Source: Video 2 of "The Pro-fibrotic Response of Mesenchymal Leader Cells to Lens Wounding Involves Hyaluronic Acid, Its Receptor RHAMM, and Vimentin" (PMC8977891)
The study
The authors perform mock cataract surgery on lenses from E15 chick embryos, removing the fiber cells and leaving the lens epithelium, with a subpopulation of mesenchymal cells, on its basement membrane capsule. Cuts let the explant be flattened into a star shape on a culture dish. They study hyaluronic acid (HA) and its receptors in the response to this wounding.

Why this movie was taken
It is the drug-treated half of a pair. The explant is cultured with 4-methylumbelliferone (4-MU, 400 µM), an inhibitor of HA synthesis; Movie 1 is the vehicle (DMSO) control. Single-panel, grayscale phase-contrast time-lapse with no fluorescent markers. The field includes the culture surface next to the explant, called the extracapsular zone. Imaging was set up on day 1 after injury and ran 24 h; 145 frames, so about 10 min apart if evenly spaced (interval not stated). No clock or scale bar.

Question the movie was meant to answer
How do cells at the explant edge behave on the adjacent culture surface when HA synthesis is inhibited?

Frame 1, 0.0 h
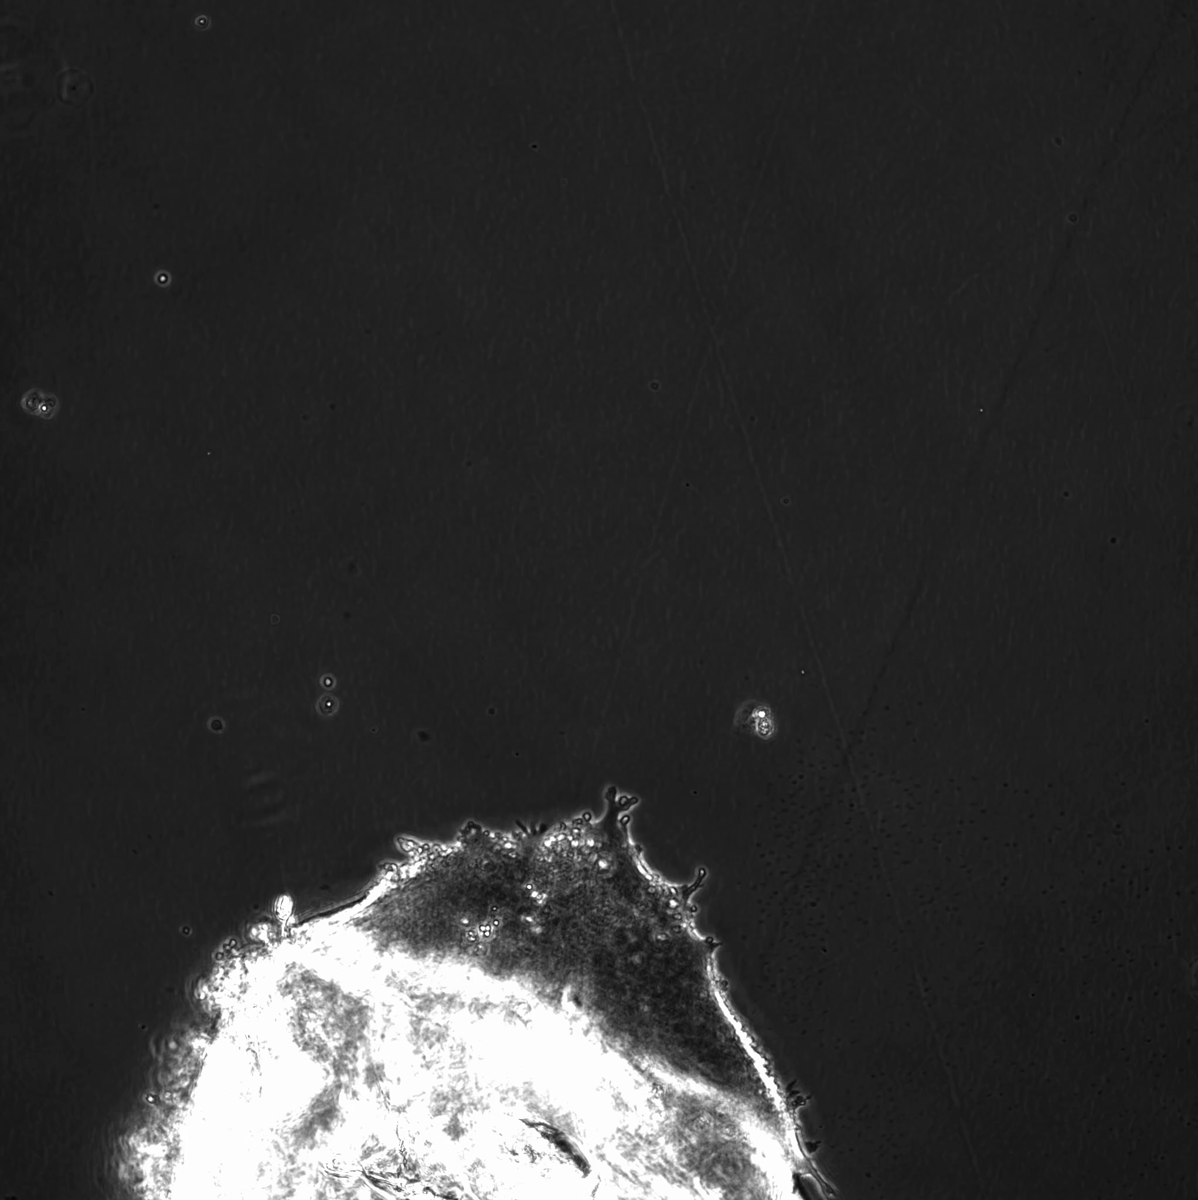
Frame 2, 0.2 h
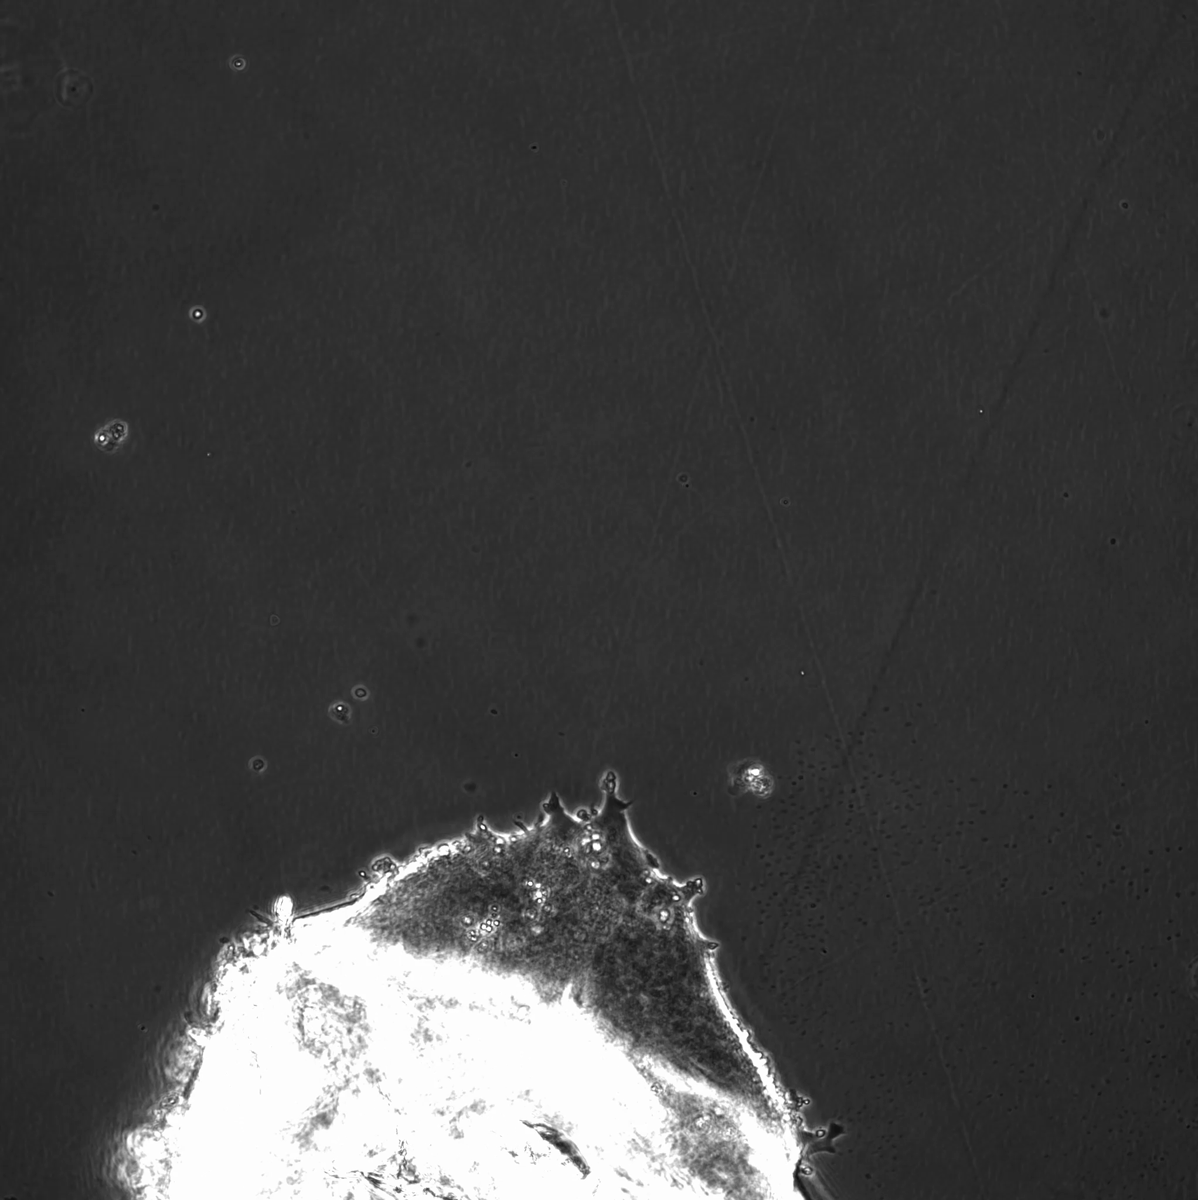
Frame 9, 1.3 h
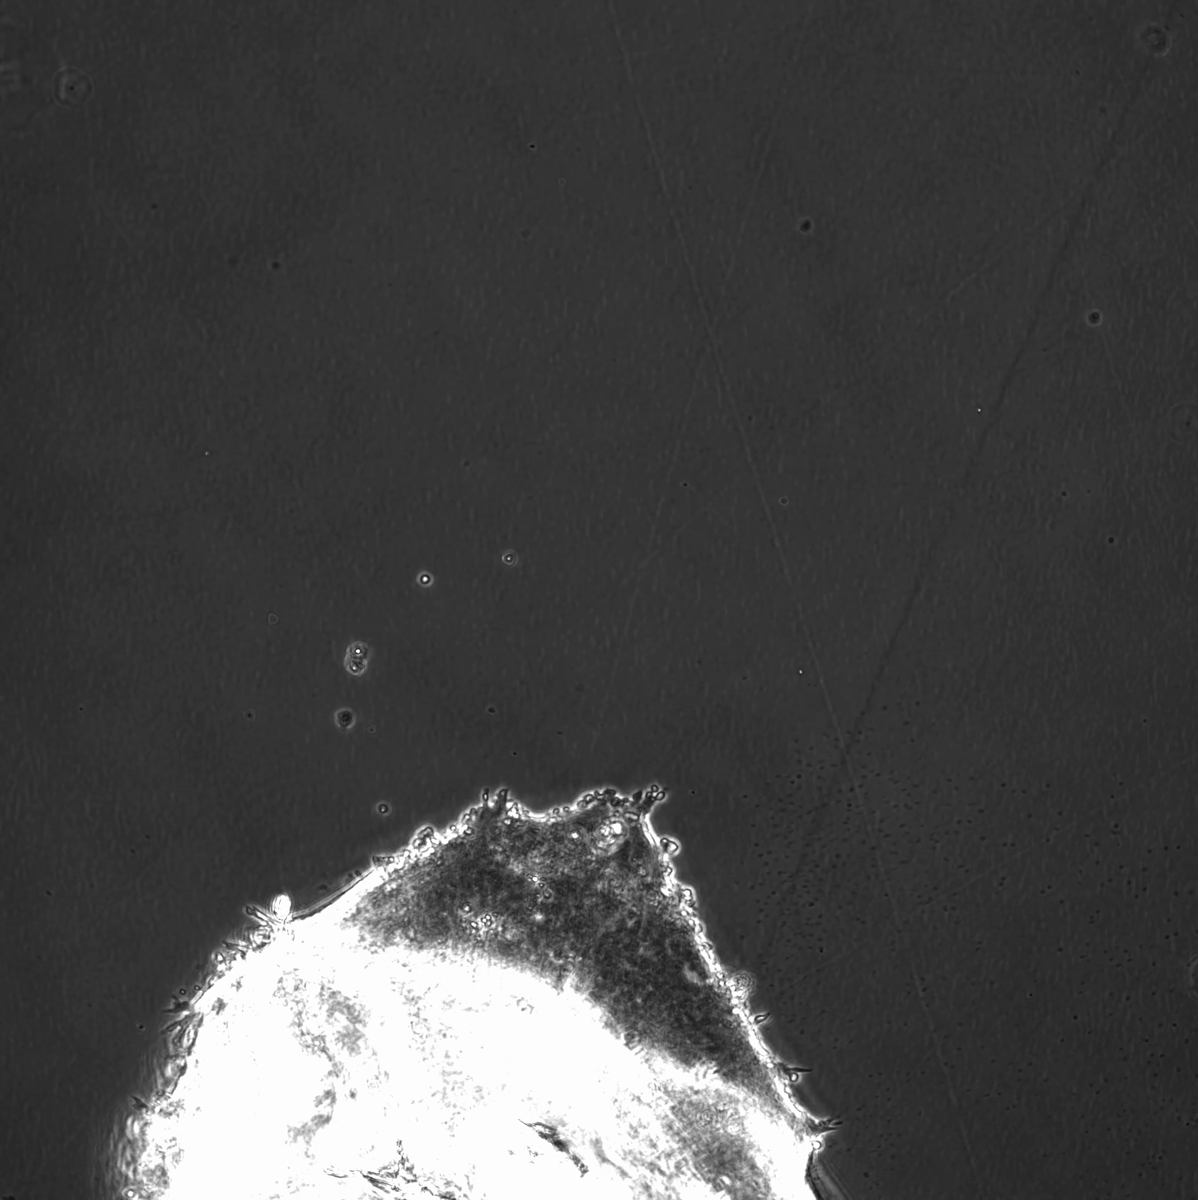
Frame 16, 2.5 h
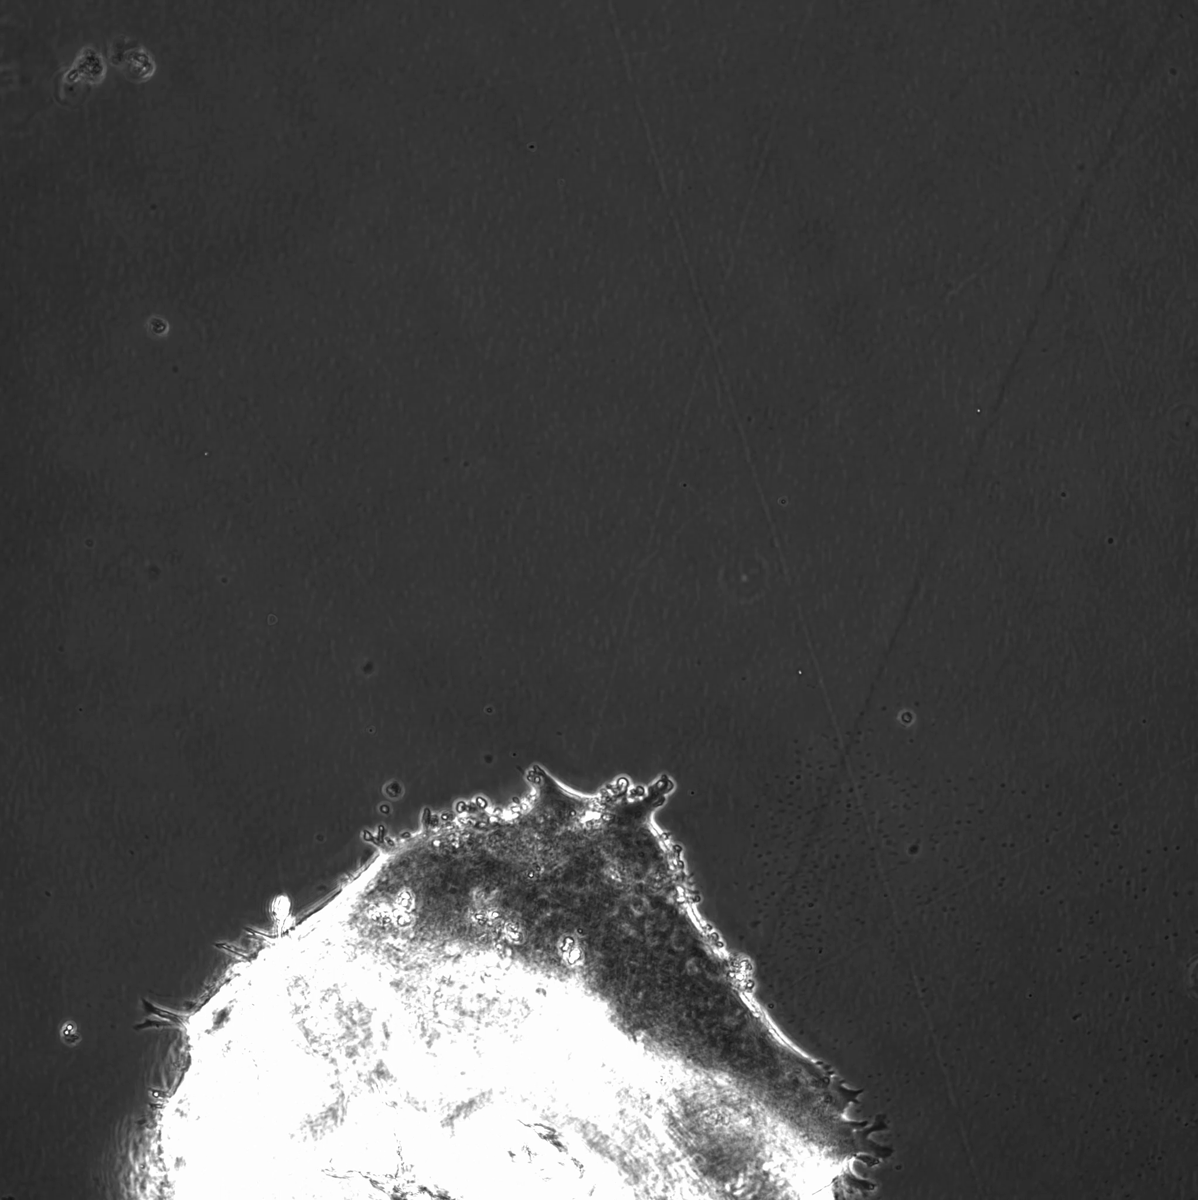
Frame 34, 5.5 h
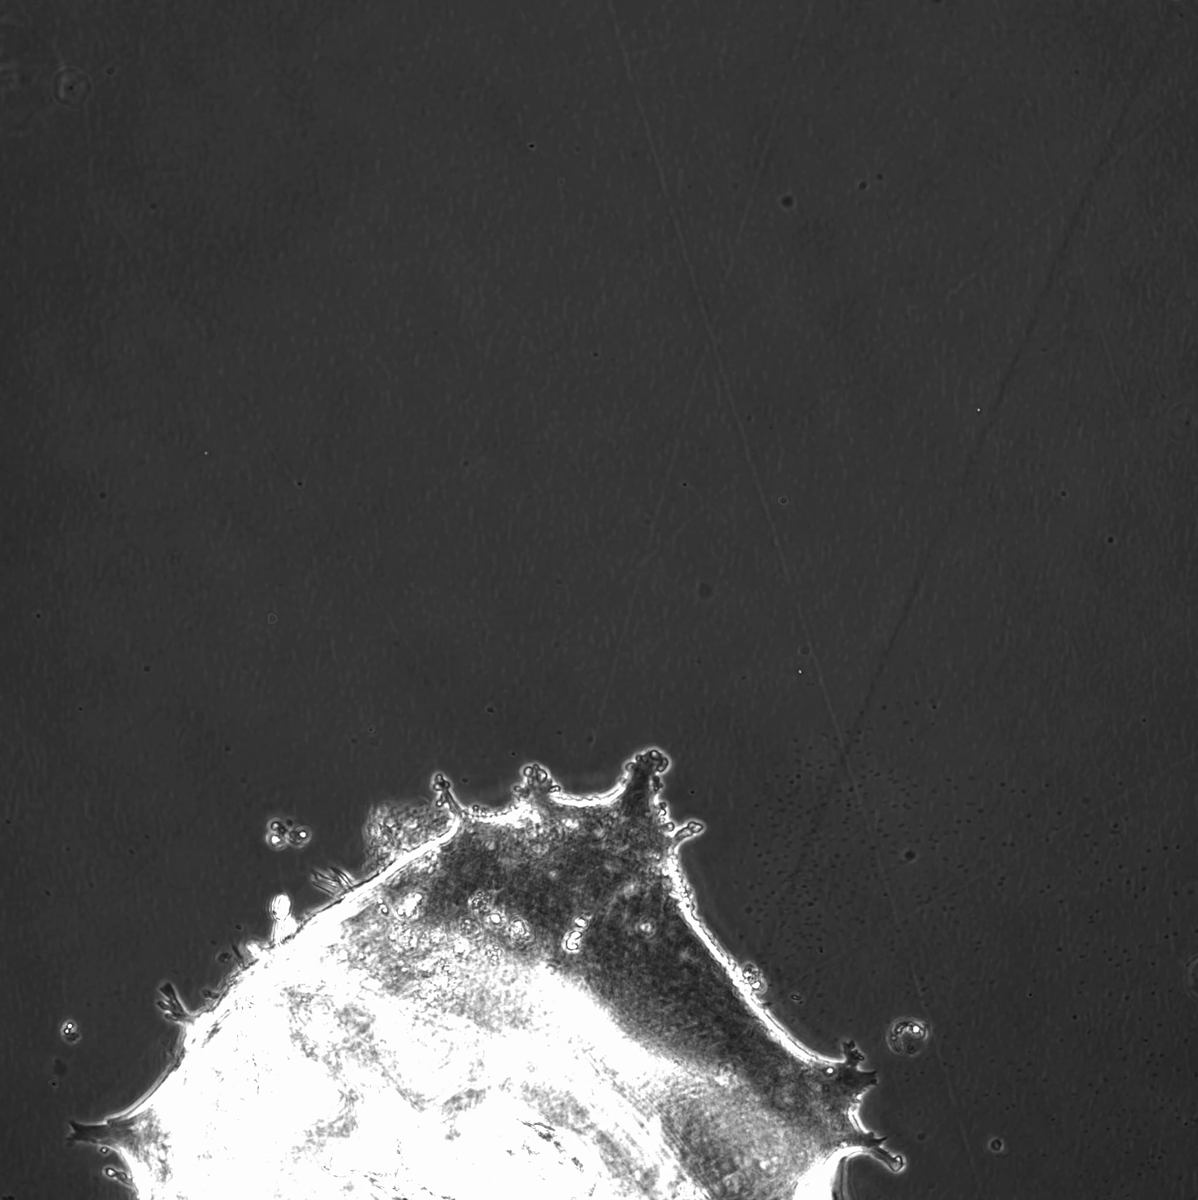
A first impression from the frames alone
After each collapse the tip margin returns to about the same line, as if it had a resting position. Seen: by eye, the tip edge after the 14.2 h and 21.7 h recoils lies close to its 0.0-2.0 h position. At 21.7 h the horns fall back to roughly the level of the arc between them, while the arc floor hardly moves. Inference: hours of outgrowth were stored mainly as elastic stretch rather than converted into new permanent tissue position. The resting line could be the capsule edge, beyond which cells lack a basement membrane to hold, or the sheet's own elastic length. Outgrowth failure would then mean failure to make extension plastic. The notes give the final position but do not compare the recoil end points.

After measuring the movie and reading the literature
Lens tissue tip twice snaps to similar line
In one drug-treated chick lens explant, the tip of the cell sheet crept outward for hours and twice snapped back to nearly the same line, although two matches could be chance and another part of the edge kept its gains.

What this report cannot show comes first. Whether the tip has a true resting position rests on 2 of 2 collapses in one flap of one explant. When I allowed for having picked the two largest drops, 9-11% of shuffled series gave end points that agree as well. The tests that would settle the cause, namely horn ablation, myosin inhibition, a capsule stain and repeated explants, cannot be run on these files.

What is seen: the tip of this 4-MU-treated flap pushes out horns for hours and loses them abruptly at frames 85-87 and 130-131, the two biggest drops of the series. After correction for a few pixels of drift, the margin stands at 416 and 419 px after the collapses, compared with 410 px at frames 7-13 and 448 and 447 px just before release.

The original description needs correcting. The line is the 1-2 h position, not the 0 h one. The first collapse took one horn of two. The floor between the horns moved 13-39 px, and tissue there 21-26 px. The right flank never returned to a line; it advanced about 90 px and kept it.

The recoil looks like release of a loaded sheet. Displacement is largest at the horns and fades over about 200 px. In the second cycle, tissue drawn 14 px outward came back to 3-4 px inside its start, while deep control tissue stayed within 4 px. In the first cycle the return was incomplete distally (n=3 points), and deep right-side tissue shifted 14-17 px outward for good. Few track points survive quality checks. Elastic recoil and active contraction cannot be separated here.

The capsule edge is an unlikely stop, since the border drawn in Fig 10 corresponds to the bright edge well inside this line.

Permanent loss of outgrowth is not general. Of area gained after frame 13, the tip kept 10%, the left flank 0%, the right flank 86%, and DMSO 91-92%. DMSO also has local retreats, mostly ending well beyond its early edge. With one explant per condition, no drug effect can be claimed.

The passages and figures I examined (Figs 1, 9, 10, DataSheet1) do not describe recoil. The nearest opened work, PMC3167843, shows tension-driven retraction of freed epithelial sheets within minutes. What remains new is two spontaneous recoils with similar end points in a lens outgrowth: a new case of a known kind, of modest interest.

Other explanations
1. Coincidence of a bounded series with similar peaks (448 and 447 px) and similar falls. The surrogate test cannot exclude it (9-11%). 0.35 that the shared line has no meaning beyond this; compatible with the best explanation for the recoil itself.

2. Residual adhesion sets the stop: the line is the base of the horns, where cells stayed attached. For: displacement dies out about 200 px behind. Against as the sole cause: the base tissue moves 15-25 px too. About 0.5; overlaps with the best explanation.

3. Capsule edge as the stop. Against: Fig 10 marks the border at the thick bright explant edge with a smooth sheet outside it; in the movie that boundary lies well inside the resting line. Identified by appearance, without a stain. 0.1.

4. Active contraction or rounding of drug-stressed leader cells rather than release under load. For: beaded tips and a thickened rim. Against: the rest of the margin does not round up at these frames. Not separable without myosin inhibition. 0.25.

5. Whole-dish disturbance triggering the collapses. Other horns persist at frames 86 and 131. 0.1 as a trigger.

6. Drift, focus change or splice. Drift is 3-4 px in total, dish debris is fixed and deep tissue is still. Under 0.02.

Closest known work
Nearest: PMC3167843 (opened). Epithelial sheets retract from a freed edge within minutes, over many cell diameters, showing sheet tension. Same: fast recoil fading into the sheet. Differs: trypsin-induced, and no spontaneous repeat or end-line comparison in the passages read.

PMC9658457 (opened): chick lens post-cataract-surgery model from Menko and Walker; PI3K p110alpha inhibition collapses vimentin-rich leader extensions. Differs: other inhibitor, migration on the capsule, fixed images for the collapse, no sheet recoil.

PMC6414652 (opened): stretch, adhesion failure and sudden recoil of single cells in fibre matrices; here the matrix recoils and the cell moves forward.

PMC9490332 (opened): chick blastoderm edge attachment maintains tension and is needed for expansion. No return line.

PMC7075903 (opened): models confluent monolayers as elastic below their rearrangement time; plausibility only.

PMC11360141 and PMC11285874 were seen in search lists only.

Left as new: two spontaneous tip recoils in a lens outgrowth under 4-MU with similar end points, in one explant.

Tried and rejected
- Statistical support for a special line: not obtained; 9-11% of selection-matched surrogates agree as well.
- Resting line for the whole margin: rejected.
- Match to the 0 h position: rejected; end points lie about 23-26 px beyond frames 2-4.
- Stationary arc floor: rejected.
- Clean tissue return in the first cycle: not obtained.
- 'No retreats in DMSO': withdrawn; local retreats exist there.
- Drift or splice as the cause: rejected.
- First sparse tracks, with forward-backward errors up to 73 px, were not relied on; a strict 8 px filter was used in checks.
- First segmentation run gave no output, replaced in a check.

